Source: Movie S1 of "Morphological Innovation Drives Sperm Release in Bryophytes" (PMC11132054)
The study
The authors film the male organs (antheridia) of the moss Physcomitrium patens in water and study the cell shape and wall mechanics of these organs. An antheridium has a single layer of sterile jacket cells, with two apical cells forming the apex, around a mass of sperm-forming cells in a central cavity. Mature sperm have two flagella.

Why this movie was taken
It is the first, basic 2D recording of a mature antheridium submerged in pure water. It is presumably wild type (Gransden strain); no mutant is named. Single panel, transmitted-light colour microscopy, no fluorescent marker; colours are those of the tissue. Parts of neighbouring structures are also in view. The paper mentions high-speed videography, but the frame interval of this file is not stated and no clock is visible in the first and last frames. Scale bar 10 µm.

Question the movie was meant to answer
What happens to a mature antheridium and its contents in water, where, and how fast?

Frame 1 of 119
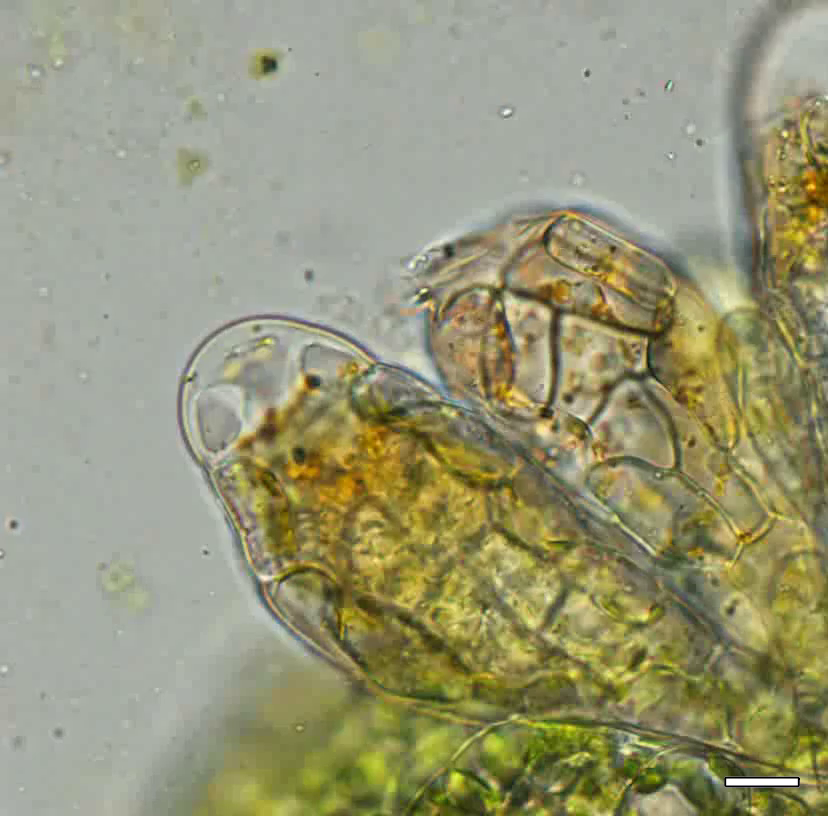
The antheridium in the centre is still closed, with its sperm held inside a jacket one cell thick. Its apex is a smooth, unbroken dome about 25 µm across, where the clear apical cells bulge outward. They are probably swollen by large, water-filled vacuoles, with a little cytoplasm and a few plastids left inside. Flatter jacket cells line the flanks, and the granular mass beneath them is where the sperm-forming cells should lie, although single sperm cannot be resolved through the jacket. The yellow to orange plastids fit a mature organ, in contrast to the chloroplast-rich green tissue below.

In mosses, free water triggers a ripe antheridium to open at its tip, and the released sperm swim to the egg. Water uptake by osmosis could raise turgor in the apical cells and swelling pressure in the cavity, until a weak wall or cell junction gives way. The movie tests whether, where and how fast this happens.

The neighbouring antheridium has a ragged, open tip, browned walls and largely clear jacket cells, so it has probably already discharged, though damage or age could look similar. A third organ, at the edge, also carries a clear, swollen tip. One frame cannot show whether pressure is rising.

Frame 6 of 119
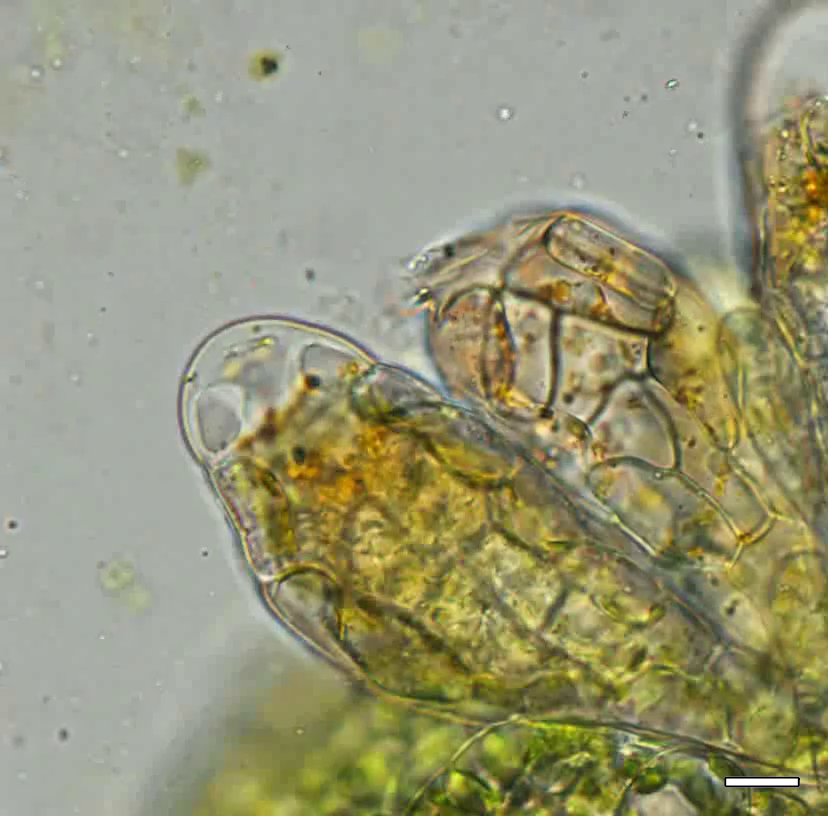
The antheridium stays closed and does not visibly swell. The apical dome keeps the same outline and width, the boundary between the clear apical cells and the granular mass below has not moved, and no sperm or fluid emerge. The jacket is therefore still holding whatever pressure exists inside.

This does not mean that the organ is at rest. A stiff wall can take a rise in turgor with very little stretch, so pressure could be building unseen, or the apical cells may already be near water balance while a wall or junction slowly weakens. Stillness over a few frames of unknown length cannot separate these. It does argue against rapid, visible ballooning of the tip at this stage.

The neighbouring antheridium is equally static and nothing leaves its ragged tip, which fits the earlier reading that it had already discharged.

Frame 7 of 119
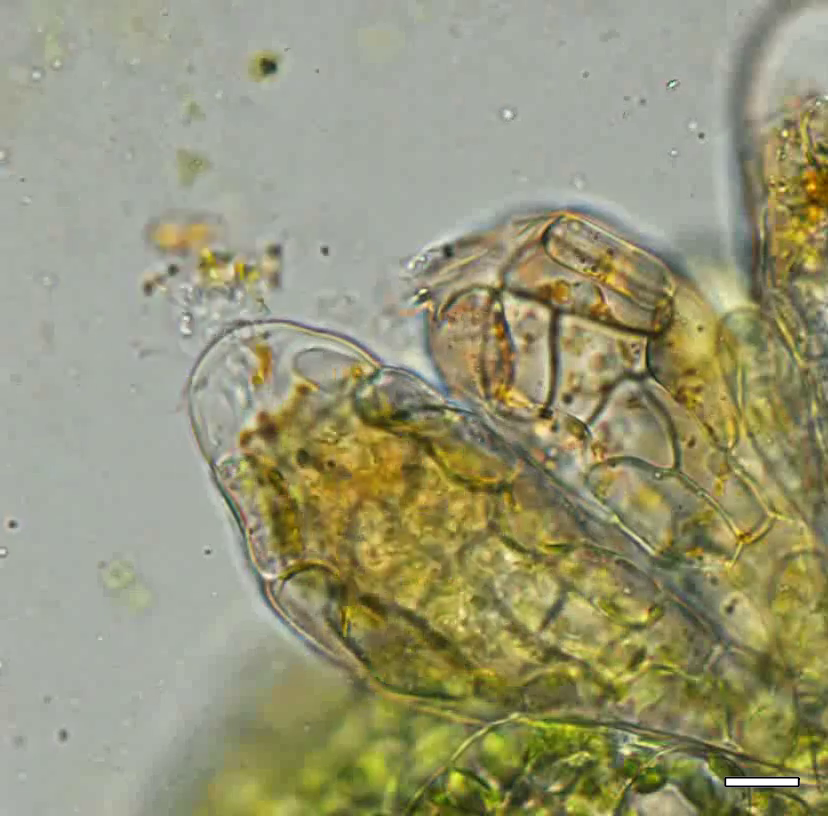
An apical cell has burst, throwing its contents into the water within one frame interval. Yellow-orange plastids and clear granular material, probably cytoplasm and vacuole fragments, now lie up to about 15 µm beyond the tip. Inside the dome, the rounded, vacuole-like compartment on the outer flank has lost its outline and the remaining plastids have shifted. The breach is probably in the outer wall near the debris, though no gap is resolved.

The whole organ recoils, not only the burst cell. The dome's outer flank draws in by about 2 µm and its crown by about 1 µm, while the jacket farther down narrows by roughly 1 µm. Stretched walls recoil when pressure is lost, so the apical cell and probably the cavity behind it had been under pressure without visible swelling. This fits earlier accounts of ripe P. patens antheridia as pressurised chambers closed by a metastable cap cell (PMC5424408). Wall weakening may still have set the moment of failure.

Pale streaks now run from the sperm-forming mass toward the crown inside the emptied cell, so its inner wall, facing the cavity, may have opened too. Some of the clear bodies outside could already come from the cavity, but none is recognisable as a sperm cell, and most of the mass is still inside.

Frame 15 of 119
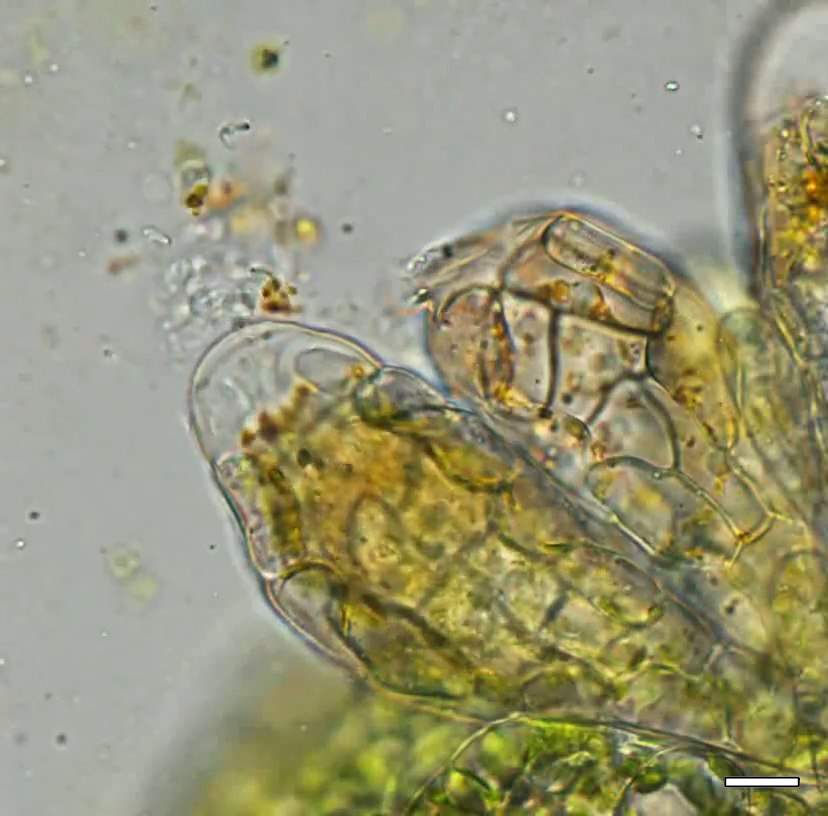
The antheridium keeps discharging after the burst, but slowly. The elongated plastid cluster still inside the dome leaves within the next frame or so and comes to rest just outside the crown, so the breach probably lies there, although no gap is resolved. The expelled plastids then only spread and drift. This fast-then-slow course fits a turgor-driven jet: water is nearly incompressible, so a small wall recoil spends the stored pressure. The dome then hardly changes, held by its stiff wall.

The cavity behind it does not rest. Seen through the motionless jacket, granules of the sperm-forming mass change place in every frame, most strongly in the half nearest the tip, and close to the burst cell they creep tipward by about 0.3 µm per frame. Faint streaks in the burst cell shift with them, so its inner wall is probably open already. The clear material beside the tip loosens into rounded bodies, which may be membrane fragments swelling in pure water or the first sperm cells to leave.

The oval compartment on the flank facing the neighbouring antheridium persists, perhaps within the second, unburst apical cell. A few curved or rod-like bodies, about 4 µm long, shift among the debris; they could be bacteria or cell fragments, and without visible flagella they cannot be called sperm.

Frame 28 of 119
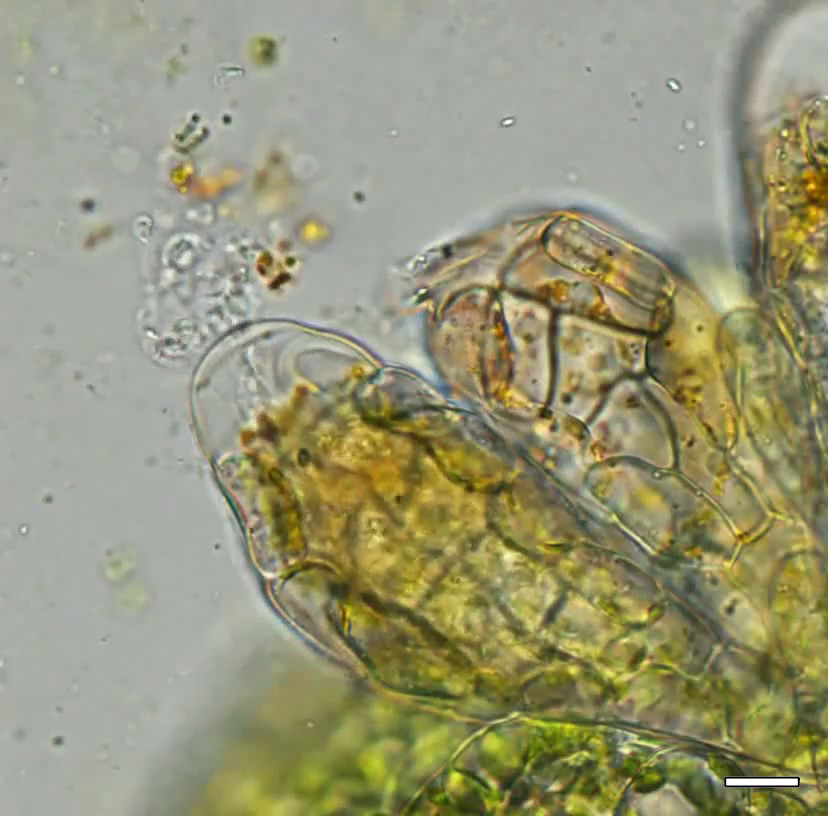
The antheridium is passing material steadily from its cavity through the burst apical cell. Faint streaks inside the emptied dome become a beaded strand linking the sperm-forming mass to the crown, while the clear cluster outside gains rounded bodies about 2–5 µm across and grows to nearly 20 µm long. This strengthens the view that the cell's inner wall has opened, though no hole is resolved.

Membrane fragments of the apical cell now look a less likely source for these bodies, because their number keeps rising after that cell's own contents have left. Many are probably sperm cells, perhaps still coiled in their membranes. Residual cytoplasm swelling in water remains possible, and no flagella or swimming are visible.

Inside the cavity, the stirring now reaches about 40 µm below the burst cell, while the base is almost still. Contents creep tipward at about 0.3 µm per frame near the burst cell and more slowly farther back, so the mass is leaving from its front. After the one-frame burst, this gradual outflow probably reflects weaker swelling pressure in the cavity, pushing viscous contents through a narrow path. The oval compartment beside the strand persists, so its cell is probably still intact.

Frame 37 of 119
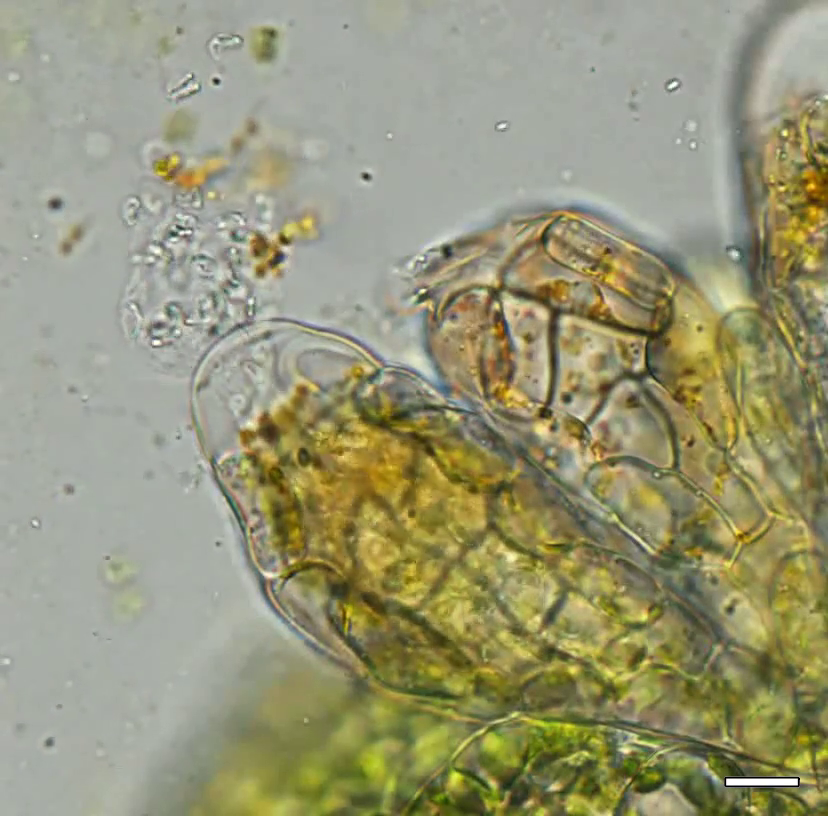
The antheridium keeps emptying through the burst apical cell, and the flow is broadening. The thin beaded strand inside the dome widens over these frames into a loose stream roughly 5 µm across, with rounded bodies of about 2–3 µm now resolved within it, one just beyond the edge of the sperm-forming mass. Behind it, the cavity contents stream tipward at about 0.5 µm per frame near the burst cell and 0.2 µm per frame some 25 µm farther back. Outside, the cluster becomes more crowded and reaches about 20–24 µm. Similar bodies inside and outside strengthen the view that they come from the cavity and are probably sperm cells, many still coiled; flagella and swimming remain unseen.

The released bodies stay together behind a faint, smooth margin instead of scattering, so a mucilage-like matrix probably holds them. Its hydration could help drive the outflow, while the growing stream pries the path wider.

The dome holds its outline, the oval compartment persists and the jacket narrows by no more than about 0.1 µm, so the jacket is not visibly squeezing the contents out. Swelling within the cavity explains this slow, steady release better than further wall recoil.

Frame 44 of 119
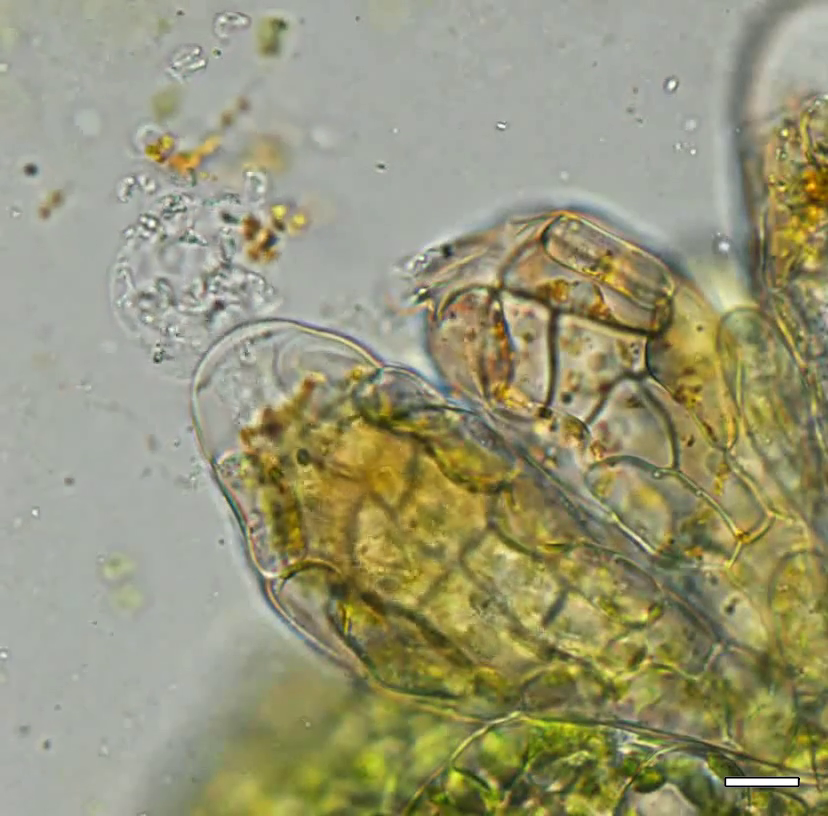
The antheridium is still discharging through the burst apical cell, and the released material is now hydrating and spreading as well as accumulating. Inside the dome, rounded bodies at the edge of the sperm-forming mass are replaced from frame to frame by others, and the stream becomes broader and less distinct. The flow is therefore continuous, fed from the cavity, where contents now move tipward over most of its length.

Outside, the cluster grows only slightly, to roughly 23 µm across, but it rounds up. Clear spaces open in its middle, while bodies collect toward its margin and beside the crown. This fits a water-absorbing matrix that swells and pushes the bodies apart, although swelling vesicles or membranes could also leave such clear areas. The curved bodies still do not swim, so they are probably immature, confined or not yet activated, if they are sperm.

The dome hardly moves, but the oval compartment changes. By frame 43 its rounded inner end has blurred, its upper outline slopes inward and the plastids at its base have shifted. Its vacuole may be shrinking or being pressed as material flows past below, though a small tilt could look similar. The curved partition beside the stream still stands, so the second cell has not joined the outlet.

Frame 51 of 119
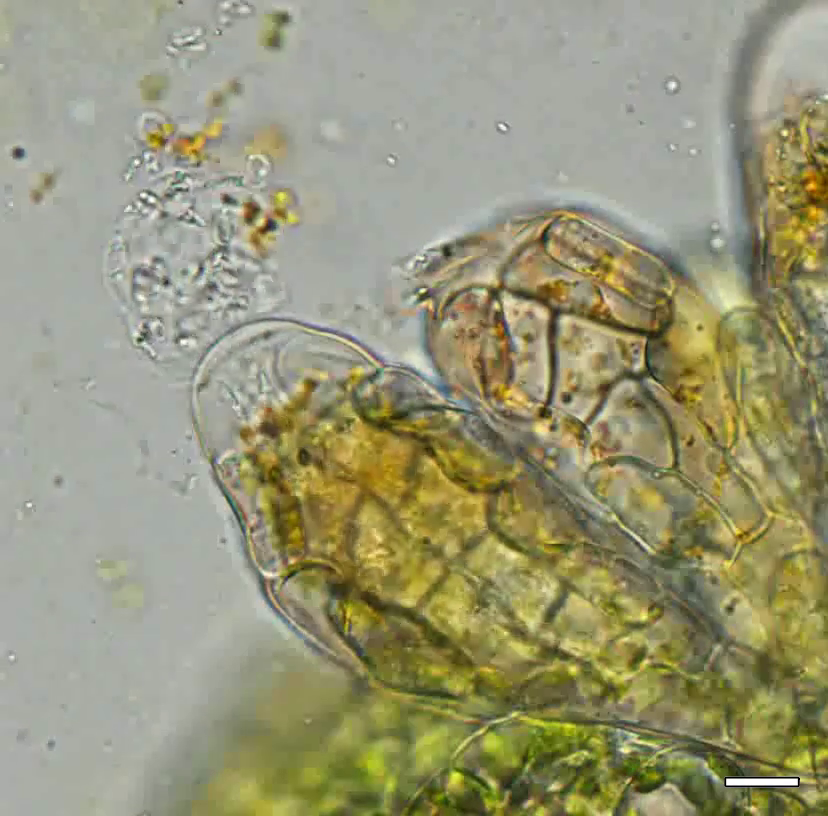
The antheridium keeps discharging, and the stream inside the burst apical cell is now more crowded. One diffuse streak is replaced by several elongated bodies and strands, spread across about 6–8 µm at the edge of the sperm-forming mass and pointing toward the crown. A viscous flow converging on a small opening would line up elongated cells in this way, so these are probably sperm cells carried passively. Strands of stretched matrix could look similar, and no beating flagella are visible. In the cavity, even the contents near the base, about 50 µm from the burst cell, have begun to stir, so the whole sperm mass is being drawn into the flow.

Outside, the cluster widens only to about 24 µm and gains bodies beside the crown, while older ones keep their relative places. A cohesive, hydrating matrix still fits best, with new material pushing in behind the old.

The brown plastids bordering the stream shift slightly but are not swept out, so they probably lie in surviving jacket cells. The dome holds, which argues against a second burst or jacket squeezing. The oval compartment is now reduced to a flatter, lens-like outline behind its intact partition, so the second apical cell is changing without spilling its contents.

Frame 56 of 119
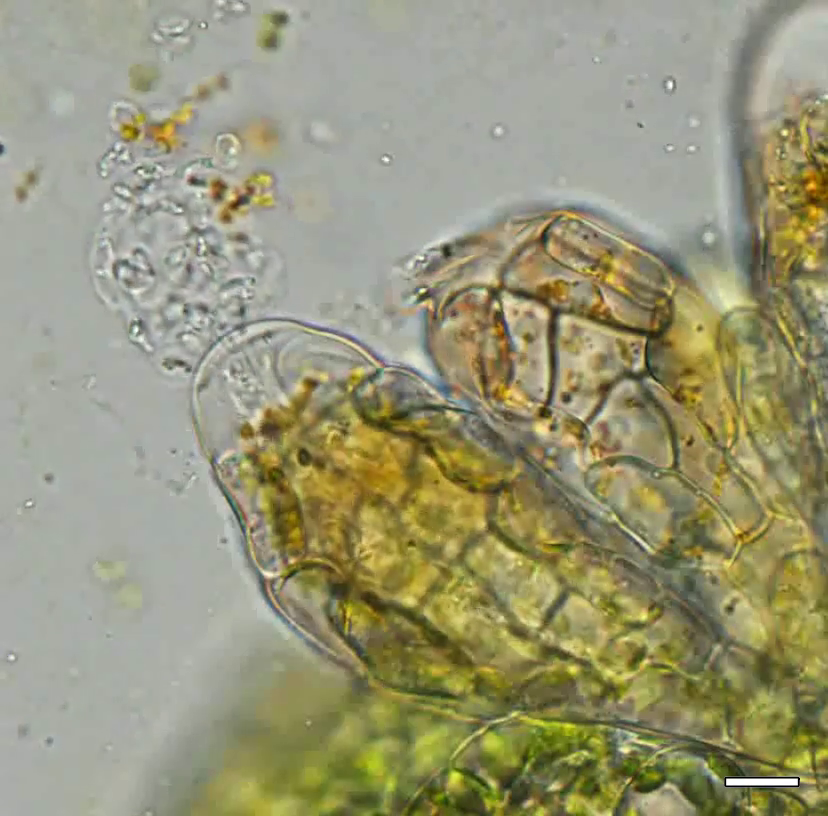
The antheridium is still discharging, and the new material now pushes the older material away from the tip. The expelled mass widens slightly, to roughly 26 µm, and its middle moves outward by about 3 µm, while the plastids attached at its far end swing by about 5 µm. A loose pair of plastids beyond the mass moves about 2 µm the same way and debris farther away moves less, so outflow and swelling at the crown are helped by a local current. Fresh bodies crowd the gap beside the crown, which keeps the breach there the likeliest exit.

Inside the burst apical cell, the scattered bodies give way to several nearly parallel streaks running from the sperm-forming mass toward the crown. These may be drawn-out matrix or folded membranes, with probable sperm cells carried between them, as expected when a viscous, cohesive material is drawn through a narrow path. The cavity contents stir strongly along their whole length, from the burst cell to the base.

The dome outline holds and the jacket barely narrows, so swelling in the cavity remains the likely drive. The second apical cell keeps its partition and its flattened vacuole outline. No swimming is visible.

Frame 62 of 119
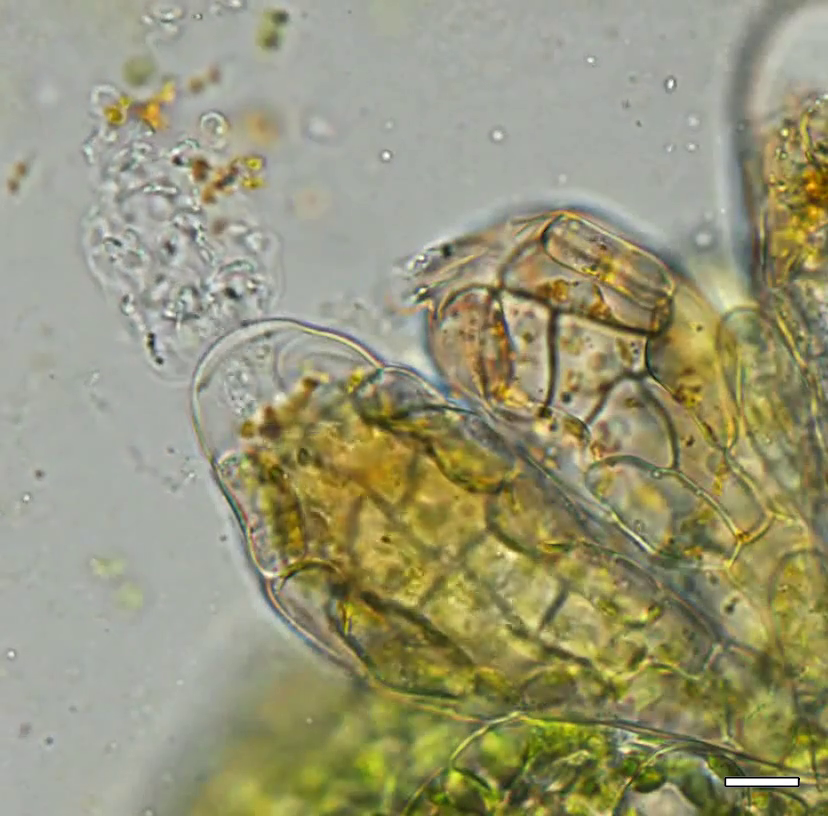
The antheridium keeps discharging at an uneven pace. Inside the burst apical cell, the parallel streaks break up within about two frames, and a granular clump, then a looser strand of rounded bodies, takes their place. Such quick turnover suggests the streaks were mostly passing material, probably stretched matrix, rather than folded membranes anchored in the cell. Uneven delivery is expected if probable sperm cells and sticky matrix leave the cavity in clumps through a narrow path. Behind that path the contents of the whole cavity stream tipward at about 0.6 µm per frame, faster than before.

Outside, bodies gather beside the crown while the older mass and its plastids move outward by another 3–4 µm, with little widening. Some loose debris beyond the mass also shifts outward, but particles elsewhere barely move, which favours a push from the crown over general drift. A dark, rod-like pair at the mass's edge turns gradually to lie along its margin, probably dragged by the advancing matrix.

The dome holds its shape, the second apical cell keeps its partition and flattened outline, and no flagella or swimming are visible.

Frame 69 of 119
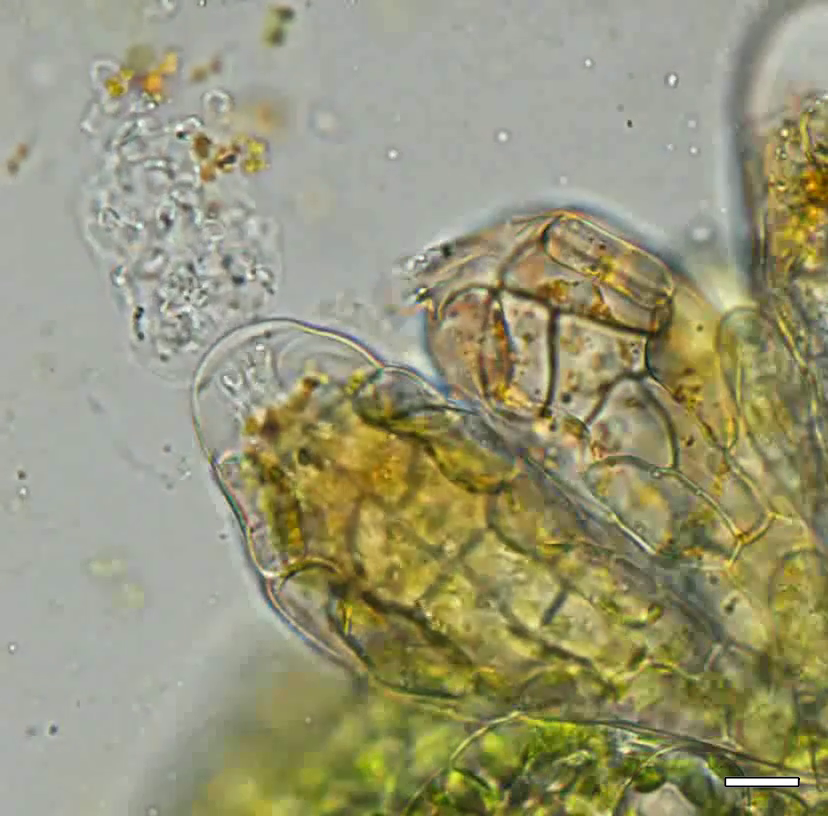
The antheridium continues to discharge, and the released mass is growing from its base at the crown. Its far end and attached plastids move outward by 3–4 µm while its near edge stays beside the dome, so it lengthens to just over 40 µm but remains about 27 µm wide. The dark rod-like pair, once near the base, has moved up along the margin, and fresh bodies fill the space behind it. Debris farther off moves less, so drift alone cannot explain this.

Inside the burst apical cell, the granular clump gives way within about two frames to streaks, and these to a fan of elongated, blunt-ended bodies about 7 µm across at the edge of the sperm-forming mass. The return of streaks strengthens the view that they are material in transit. The fan probably holds sperm cells stretched by the flow, though folded matrix could look similar. It is fed from deep inside, because the cavity contents are in motion from the burst cell to the base.

The dome holds and nothing swims, so swelling in the cavity remains the likeliest drive. In the second apical cell the flattened vacuole outline is fading, while its partition stays in place.

